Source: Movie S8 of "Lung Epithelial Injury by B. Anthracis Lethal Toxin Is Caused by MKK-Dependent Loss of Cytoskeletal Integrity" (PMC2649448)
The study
The authors treat primary human lung epithelial cells with Bacillus anthracis lethal toxin, a protease that cleaves most MAP kinase kinases (MKKs), and examine barrier function, cytoskeleton and cell movement. They compare the toxin with chemical inhibitors of the MKK/MAPK pathways.

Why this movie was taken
It is one of a set comparing untreated, toxin-treated and inhibitor-treated cells. Here normal human bronchial epithelial (NHBE) cells on collagen-coated coverslips were incubated for 48 h with the JNK inhibitor JNKII (listed at 5 µM); no toxin is mentioned for this movie. Medium containing growth factors was added to the whole dish just before filming, with no gradient. Single panel, greyscale, described as bright field, 20× objective, no fluorescent marker. One image every 30 s for 40 min; the counter at top right runs from 00 to 40, consistent with minutes. Scale bar 20 µm.

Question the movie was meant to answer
How do the shape, edges and position of airway epithelial cells behave over time when JNK is inhibited?

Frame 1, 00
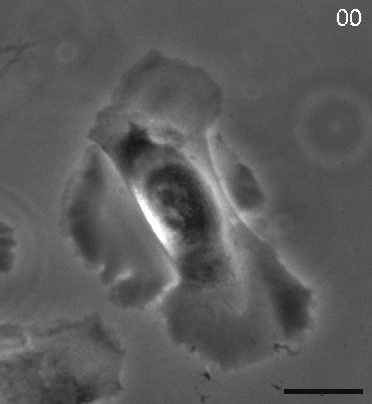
This is a primary human bronchial epithelial cell crawling on collagen with few neighbours. Such cells normally advance when growth-factor receptors activate Rac and Arp2/3, so that branched actin pushes out a thin lamellipodium. Integrin adhesions anchor the new edge, and myosin II pulls the body forward and releases the rear. JNK, activated by MKK4 and MKK7, feeds into this cycle: in other cells it phosphorylates the adhesion protein paxillin, promoting adhesion turnover, and it also drives transcription through c-Jun. After 48 h of inhibitor, both fast and slow effects are possible. With fresh growth factors and no gradient, the movie tests whether edges still protrude, retract and produce net movement.

At the start the cell is well spread, about 80 µm long, and has no single front. Its thick body, probably containing the nucleus, appears dark and granular, while broad, thin, organelle-poor lamellae extend from both ends and, apparently, from the flanks. Smooth concave borders between lobes suggest edges under tension between adhesions, and darker patches near several margins may be thickened or ruffling lamella. I see only one clear cell body, but the flank sheets could belong to overlapping neighbours. A second cell lies close by, apparently not in contact. One frame cannot tell which edges are advancing.

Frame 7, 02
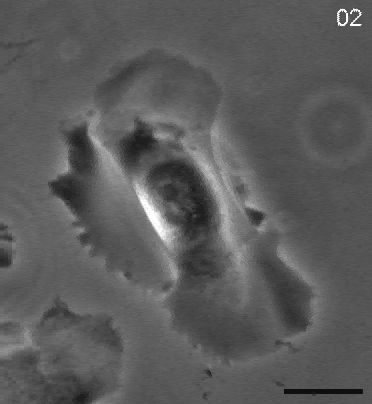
The cell is turning over its edges within minutes while its body stays put, so protrusion and retraction are both running without yet producing net travel. One flank shows this best. The half toward the upper lobe pushes outward by several micrometres and condenses into two dark, pointed folds, probably thickened or ruffling lamella. Meanwhile its opposite end pulls in by a similar distance, losing its small lobe and cleft. The margin between becomes toothed, as expected if tension draws the membrane in between adhesions that still hold.

The upper lobe spreads sideways toward this flank, whereas the lower lobe draws back slightly. On the other flank, the dark patch fades as a small dark point appears beside it. The neighbour also remodels its near margin.

Rac-driven actin assembly and myosin contraction probably act in separate sectors, with no shared front. JNK inhibition, if effective here, has not stopped edge turnover; whether it alters the rate needs the untreated cells.

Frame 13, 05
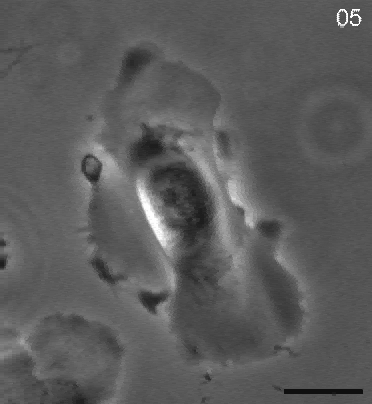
The flank has reversed its direction within three minutes, so its sectors are switching between protrusion and retraction. The two folds merge into one thick ridge, which pulls back toward the body and rounds into a ringed knob. The most prominent part of this margin loses nearly 10 µm, and fine spikes left along it are probably retraction fibres at lingering adhesions. This suggests the folds were poorly anchored lamella that lifted and collapsed under contraction and membrane tension. The knob could be a bleb or a ruffle closing around fluid; no uptake is visible.

From about clock 04, the opposite end of the flank, which had been pulling in, sends out new dark protrusions, probably fresh actin-driven ruffles. The upper lobe pushes out a dark ruffle at its tip while its side narrows, and the lower lobe sprouts a tab as its outer edge retreats.

The nuclear region barely moves. Under the inhibitor, both extension and release still work locally, but without a lasting front.

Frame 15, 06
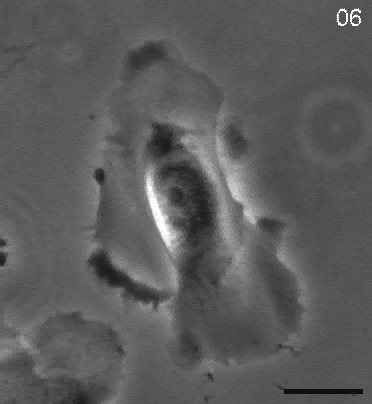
The flank's newly active end is now building one continuous ruffle, suggesting that actin assembly there has become coordinated along the margin. Its two separate dark protrusions grow toward each other and join within about a minute into a thick band roughly 20 µm long, with short spikes beyond it. Thickened or upfolded lamella would give this dark contrast, so the band need not mean firm new attachment.

The rest of the flank keeps withdrawing by about 2 µm, leaving a taut, straighter edge. The knob shrinks from a ring to a small solid dot while staying at the margin, which fits a collapsing bleb or draining ruffle better than fluid uptake. Above it, thin grey lamella now fills the cleft between this flank and the upper lobe.

The thick body starts to swing away from the withdrawing flank: its facing edge draws in about 2 µm, the nucleus follows by about 1 µm, and the dark cytoplasm ahead of the nucleus moves about 3 µm. The body probably recoils because that flank has lost anchorage and pulls less. The opposite flank pushes out a dark, rounded ruffle, the upper lobe's ruffle spreads along its tip, and the lower lobe's corner bulges outward. Protrusions still compete in several directions.

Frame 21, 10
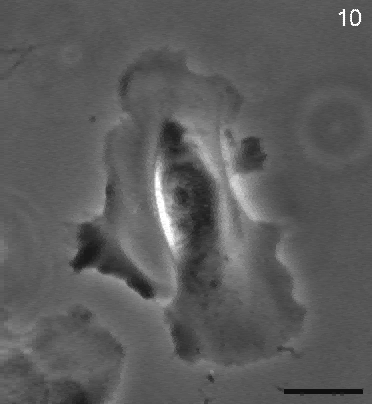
The flank's coordinated ruffle does not last: actin assembly breaks back into separate centres, and the cell's protrusions keep competing. Within about a minute the band divides into two rounded lobes. The outer one pushes 4-5 µm away from the body and sharpens into a jagged corner, while the inner one narrows along the margin. Beside this corner the edge withdraws roughly another 2 µm, carrying the knob inward as it shrinks into the margin. The deepening curve suggests tension on the edge between anchored points.

The opposite flank's ruffle also splits: its base fades while its outer part advances 4-5 µm. The upper lobe's tip slips back about 2 µm as its dark ruffle thins, but its shoulder extends sideways, so the sheet may be flattening. The lower lobe's corner darkens, then spreads along the edge.

The body continues to swing upright: the nucleus shifts about 1 µm farther from the withdrawing flank, and the body's long edge turns by about 6°, lining up with the upper lobe. Unequal pulling by the two flanks probably drives this turn. Under inhibitor, vigorous protrusion has so far reoriented the body more than it has moved it.

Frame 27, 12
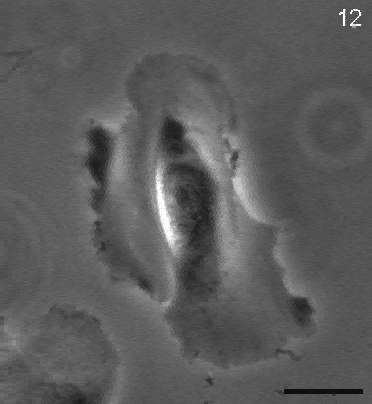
The flank that kept withdrawing has switched back to protrusion, so the cell is moving its actin assembly to a new sector rather than extending one front. Toward the upper lobe, its edge darkens first as a small patch, then grows within about two minutes into a ruffle some 15 µm long and 4-5 µm farther out. The jagged corner meanwhile frays into finger-like points and collapses about 6 µm, turning the concave margin nearly straight. The new ruffle starts before most of this collapse, so released tension alone is unlikely to have triggered it; the sectors may compete for Rac activity or actin, which is a guess.

The opposite flank's ruffle folds back by about 7 µm to small remnants, suggesting weak anchorage. The lower lobe loses the ruffle at one corner and builds another at the far corner. The upper lobe holds its tip and pushes about 5 µm into the dip beside its far-side shoulder, so its outline rounds as thin sheet is added there.

The nucleus, with a probable dark nucleolus, now moves about 1 µm toward the upper lobe. Under inhibitor, flank edges still release readily, while the body has begun a slow advance in another direction.

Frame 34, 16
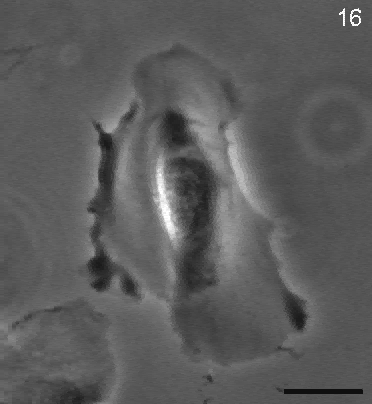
The ruffling is spreading along the whole flank, but it folds back instead of advancing, so actin assembly here is again not turning into durable spreading. The ruffle toward the upper lobe first scallops outward and sends a spike from its corner, starting at clock 14 and reaching about 5 µm by clock 15. The spike then shortens, and the ruffle narrows into a thin ridge about 5 µm closer to the body than at its farthest reach. This probably reflects poorly anchored membrane swept inward by actin flow and myosin pull.

Meanwhile the flank's collapsed far end restarts: a small patch forks, thickens into rounded knobs and joins the ridge by about clock 16. These knobs now lie within a few micrometres of the neighbour, without clear contact.

The opposite flank clears its remnants into a smooth, probably tensed concave edge. The upper lobe pushes its tip out about 3 µm by clock 14, then loses most of that gain, while the lower lobe's ruffled corner narrows and draws in. The nucleus moves 1-2 µm farther toward the upper lobe, continuing the advance that began near clock 10. Under inhibitor, the body therefore moves slowly while the near flank works without net gain.

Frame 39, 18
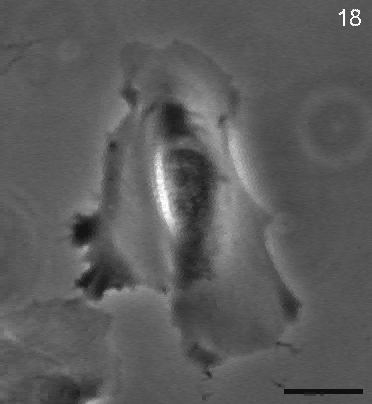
The cell is concentrating actin assembly at the flank's far end, beside the neighbour, while the rest of that flank quiets. The separate knobs there merge by about clock 17 into a fan of finger-like ruffles. A dark knob above them, growing from a small swelling in the ridge, ends about 5 µm beyond the earlier margin. Meanwhile the long ridge moves in about 2 µm and fades, probably as its folded membrane flattens or is drawn inward. The fan's tips now reach or nearly reach the neighbour, whose dark near rim has faded; contact cannot be confirmed, and no contact-triggered withdrawal is visible yet.

The upper lobe sends a thin sheet up to 5 µm sideways, with a knob at its base. The lower lobe starts a ruffle at its near corner while its end edge turns concave and its far-corner ruffle shrinks. Relative to the substrate, the nucleus advances another 0.5-1 µm toward the upper lobe, so the body keeps creeping in one direction while the busiest protrusion points sideways.

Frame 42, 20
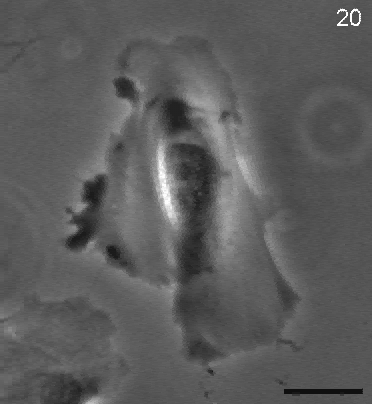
The cell abandons its protrusion beside the neighbour and shifts ruffling along the same flank. The fan first condenses, darkens and draws 2-3 µm away from the neighbour by clock 19. It then snaps back about 8 µm more between successive images, within about 30 s, leaving a smooth oblique edge and one shrinking dark knob. So abrupt a recoil fits adhesions giving way under membrane tension and myosin pull better than gradual actin disassembly.

This could be contact inhibition of locomotion, since the fan's tips had just reached or nearly reached the neighbour. However, a ruffle here also collapsed earlier without visible contact, and the neighbour keeps its margin roughly in place, so weak anchorage explains it equally well.

Meanwhile the knob higher on the flank spreads toward the upper lobe into a jagged ruffle nearly 20 µm long, with spikes reaching 1-2 µm farther out. The knob at the upper lobe's base also enlarges, and the opposite flank's concavity fills slightly. The nucleus gains little more than 0.5 µm toward the upper lobe: under inhibitor, local release is far faster than body movement.

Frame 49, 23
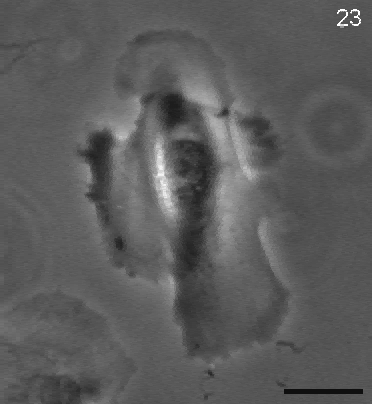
The cell shifts ruffling along the flank toward the upper lobe while starting a new protrusion on the opposite flank. The jagged ruffle first splits: its upper part lengthens along the margin, then its spiked lower part shrinks and folds in by about clock 22, leaving that corner 7-9 µm closer to the body. The surviving part becomes a ridge roughly 15-18 µm long, and its leading end carries the margin out at least 6 µm. This looks like actin assembly spreading sideways, as lateral protrusion waves do in other cells, although separate starts could also explain it.

The opposite flank's ruffle begins as a small patch near clock 21 and fans out about 10 µm within two minutes. The knob at the upper lobe's base rounds up and is drawn in to the body's near-side shoulder. There it joins a thin dark line that now crosses the base of the lobe to the opposite notch, probably folded membrane along a tensed boundary between thin lobe and thick body. The lobe's tip advances 2-3 µm, and the lower lobe's pointed corner blunts.

The nucleus follows the lobe by about 2 µm, a clear step. Under inhibitor, the body thus tracks the flat lobe rather than the ruffling flanks.

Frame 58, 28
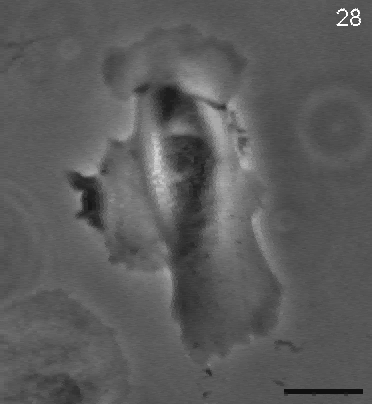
The cell now spreads most steadily at its upper lobe, while both flanks keep making ruffles that fold back. From clock 23 to about 27 this lobe widens by roughly 7 µm as both shoulders push out, and its tip gains at most 1-2 µm. It stays thin and grey, as expected if branched actin is extending a flat, better-anchored lamella. The dark line across its base sharpens from notch to notch, consistent with a fold under tension.

The opposite flank's fan condenses into two dark arcs within a minute, then draws in about 8 µm to faint remnants. This slow collapse suggests ruffled membrane swept inward by actin flow rather than sudden adhesion failure.

On the near flank, the ridge's leading end first pushes 2-3 µm farther out as a dark corner by clock 25, then breaks into knobs and withdraws nearly 10 µm. By clock 26 a separate knob forms farther down, and within two minutes it becomes a dark, spiked ruffle about 15 µm long. The gap between them favours a separate start over the sideways spread I suggested earlier.

The nucleus advances about 1 µm more toward the spreading lobe, which is acting as a slow front under inhibitor.

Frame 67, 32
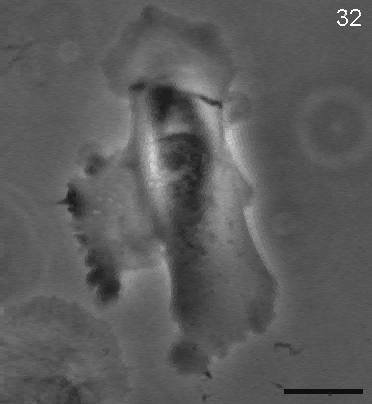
The near flank is now converting ruffling into spreading: a flat sheet fills in behind the ruffle, where earlier ones mostly folded back. The spiked band loosens into pieces by about clock 30, and thin grey lamella then occupies the space behind it, carrying the broad margin out roughly 8 µm. New adhesions probably hold this sheet, though unlabelled images cannot show them. Dark ruffles persist along its edge, and those at the far end push about 8 µm toward the neighbour by clock 32, without clear contact.

The upper lobe advances about 5 µm at its tip, while its shoulder beside the opposite flank draws in 2-3 µm. The opposite flank clears its remnants and withdraws 4-5 µm into a taut edge, then starts a small rounded protrusion near the upper lobe. The lower lobe grows a rounded ruffle at its near corner.

Gain on one flank and loss on the other suggests a sideways bias under inhibitor. The nucleus moves about 1 µm toward the upper lobe and slightly less toward the gaining flank, so the body still follows the lobe at least as much as the new sheet.

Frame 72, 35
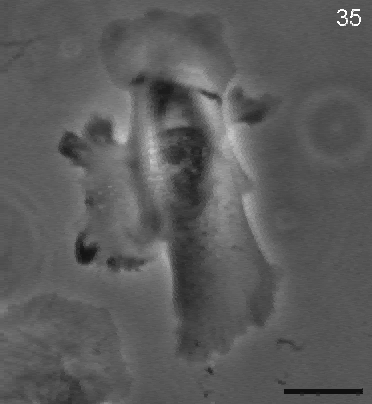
The cell does not keep the sideways bias suggested at clock 32: the near flank withdraws from part of its new sheet and moves its protrusion to both corners. The spiked ruffle at mid-margin shrinks to a dot, and the edge draws in about 4-5 µm, so any new adhesions hold only part of the gain. The ruffles beside the neighbour retreat about 10 µm over two minutes, leaving a curled knob and a short band. This gradual withdrawal suggests membrane swept inward by actin flow and myosin pull rather than the earlier abrupt release, and no clear contact precedes it.

Meanwhile the flank's upper corner grows from a knob into a two-lobed ruffle reaching 8-9 µm farther out. The opposite flank's small protrusion darkens and extends about 7 µm at the same time, so protrusion again opposes itself. The upper lobe pushes out its shoulders as its tip slips back slightly, and the lower lobe's ruffle shrinks away. The nucleus gains less than 1 µm. Under inhibitor, the flank protrusions remain short-lived, while the flat upper lobe persists.

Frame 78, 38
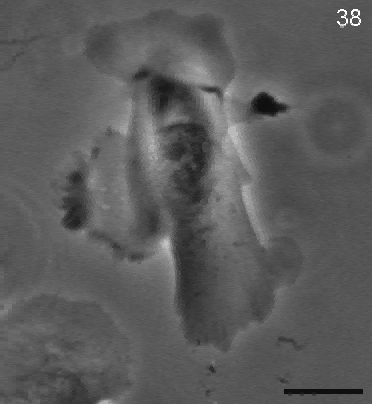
The cell moves its near-flank ruffling from the corners to mid-margin, apparently by sideways spread. The curled knob beside the neighbour sends a dark band along the edge by clock 36. Its original end then fades as the band thickens and pushes the middle out 5-6 µm. This continuity supports the lateral spread I doubted at clock 28, at least here, and fits actin assembly propagating along the edge. Meanwhile the upper corner's two-lobed ruffle sharpens, then shrinks to dots as its edge withdraws about 8 µm.

The opposite flank's protrusion extends about 5 µm to a point by clock 36, then condenses into a dark tip and shortens, leaving a faint thin base. Its membrane is probably folding up rather than anchoring.

Thin grey sheets spread more steadily: the upper lobe's near-side shoulder gains about 4 µm, and a rounded lobe grows about 6 µm from the lower lobe's opposite-side corner, while the lower end draws in 2-3 µm. The nucleus moves no more than about 0.5 µm, so the body's advance has nearly paused while its edges keep remodelling under inhibitor.

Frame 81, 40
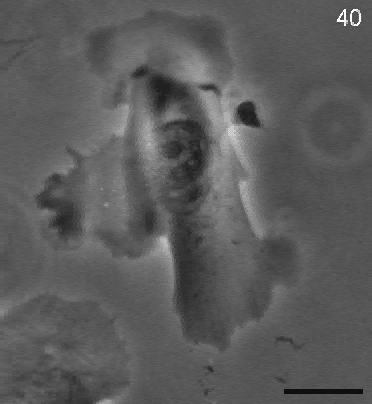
The cell ends the movie still trading protrusion between its sides. On the near flank, actin assembly keeps pushing the mid-margin ruffle outward: it breaks into jagged lobes reaching about 6 µm farther, and a thin spike appears at its upper edge. The dark band beside the neighbour loosens into a thin grey sheet, probably as folded membrane flattens. On the opposite flank, the protrusion's dark tip is drawn in steadily by about 7 µm and becomes compact. This gradual withdrawal fits contraction or inward actin flow better than sudden adhesion failure. A small new protrusion starts in the notch below the upper lobe's near-side shoulder.

The upper lobe barely changes, and the lower lobe's rounded extension darkens without advancing. The nucleus adds about 0.5 µm toward the upper lobe, bringing its total to 9-10 µm since the start. Over 40 minutes under inhibitor, this cell therefore keeps making and releasing flank protrusions without a lasting front there, yet its body creeps after the thin upper lobe. Whether JNK inhibition causes the weak persistence of the flanks cannot be read from this cell alone.

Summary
The cell runs two motions at once. At its flanks, actin-driven ruffles form, fold back and restart within minutes, probably through Rac-driven assembly opposed by myosin pull and weak adhesion. The near flank reverses by clock 05, ruffles again by 12, loses its fan beside the neighbour abruptly near 20, fills in a flat sheet by 32 and partly withdraws it by 35.

Beneath this, the body first swings upright, its long edge turning by about 18° by clock 10, then travels toward the upper lobe. The nucleus moves 9-10 µm against the substrate, about 7 µm of it between clocks 10 and 28 (0.4 µm/min), and nearly stops by 35. The lobe widens by almost 10 µm and advances about 8 µm, while the lower lobe narrows and its end draws in about 3 µm. From about 20, a dark line, probably a membrane fold, crosses the lobe's base just ahead of the body. The cell therefore does translocate, at 0.2-0.25 µm/min overall, with the thin upper lobe as a weak front.

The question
In this inhibitor-treated cell, edges stay very active: flank ruffles extend and collapse by 5-10 µm within minutes. The shape changes from broad and oblique to longer and straighter, with a wide upper lobe by 40, and position changes slowly toward that lobe. JNK inhibition did not abolish protrusion, release or movement here.

Comparison with companion movies is limited to single fields. An untreated cell keeps a smooth, thin, nearly continuous lamella with few dark ruffles, begins withdrawing one side near clock 20 and becomes a crescent with one broad front by 40. A toxin-treated cell and a cell given all three inhibitors instead fold dark ruffles around their margins without a clear front. The JNK-inhibited cell shares their folding ruffles but still moves its body behind a lobe. This fits a partial loss of front organisation, but individual variation could explain it, and nothing reports JNK activity. A review notes that toxin-resistant MKK1/2 restores polarity and motility in toxin-treated lung epithelium (PMC3202839), which suggests that lost MKK1/2 signalling accounts for much of the toxin's effect.

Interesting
First, body movement seems uncoupled from the most vigorous ruffling: the nucleus follows the quiet, flat upper lobe, which may carry the productive adhesions. I am fairly sure of the displacement, not the cause. Paxillin imaging with traction force microscopy would test it; in rat kidney cells JNK controls paxillin phosphorylation and adhesion dynamics (PMC2762617).

Second, ruffling on the near flank recurs with a rhythm. Its end toward the upper lobe peaks near clocks 4, 14.5, 25 and 35.5, about every 10 min, and the end beside the neighbour peaks between them, near 9, 18.5 and 33. The ruffle often appears to travel along the edge from one end to the other. Rac-Rho feedback can generate periodic, propagating activity in other cells (PMC7380942), though linking it to this flank is a guess. The opposite flank recurs more slowly, peaking near 10, 25 and 37 at a site that moves with the body. Confidence is good for the timing in this cell, low for the mechanism. Rac and Rho biosensors with edge kymographs from many cells, with and without inhibitor, would test it.

Third, the near flank's fan reaches or almost reaches the neighbour at 18, then recoils about 8 µm within 30 s by 20. This could be contact inhibition or simple adhesion failure, and the next far-end ruffle, near 33, withdrew gradually without clear contact. Confidence is low. Comparing recoil at contacting and free edges, with membrane and E-cadherin labels, would separate them.

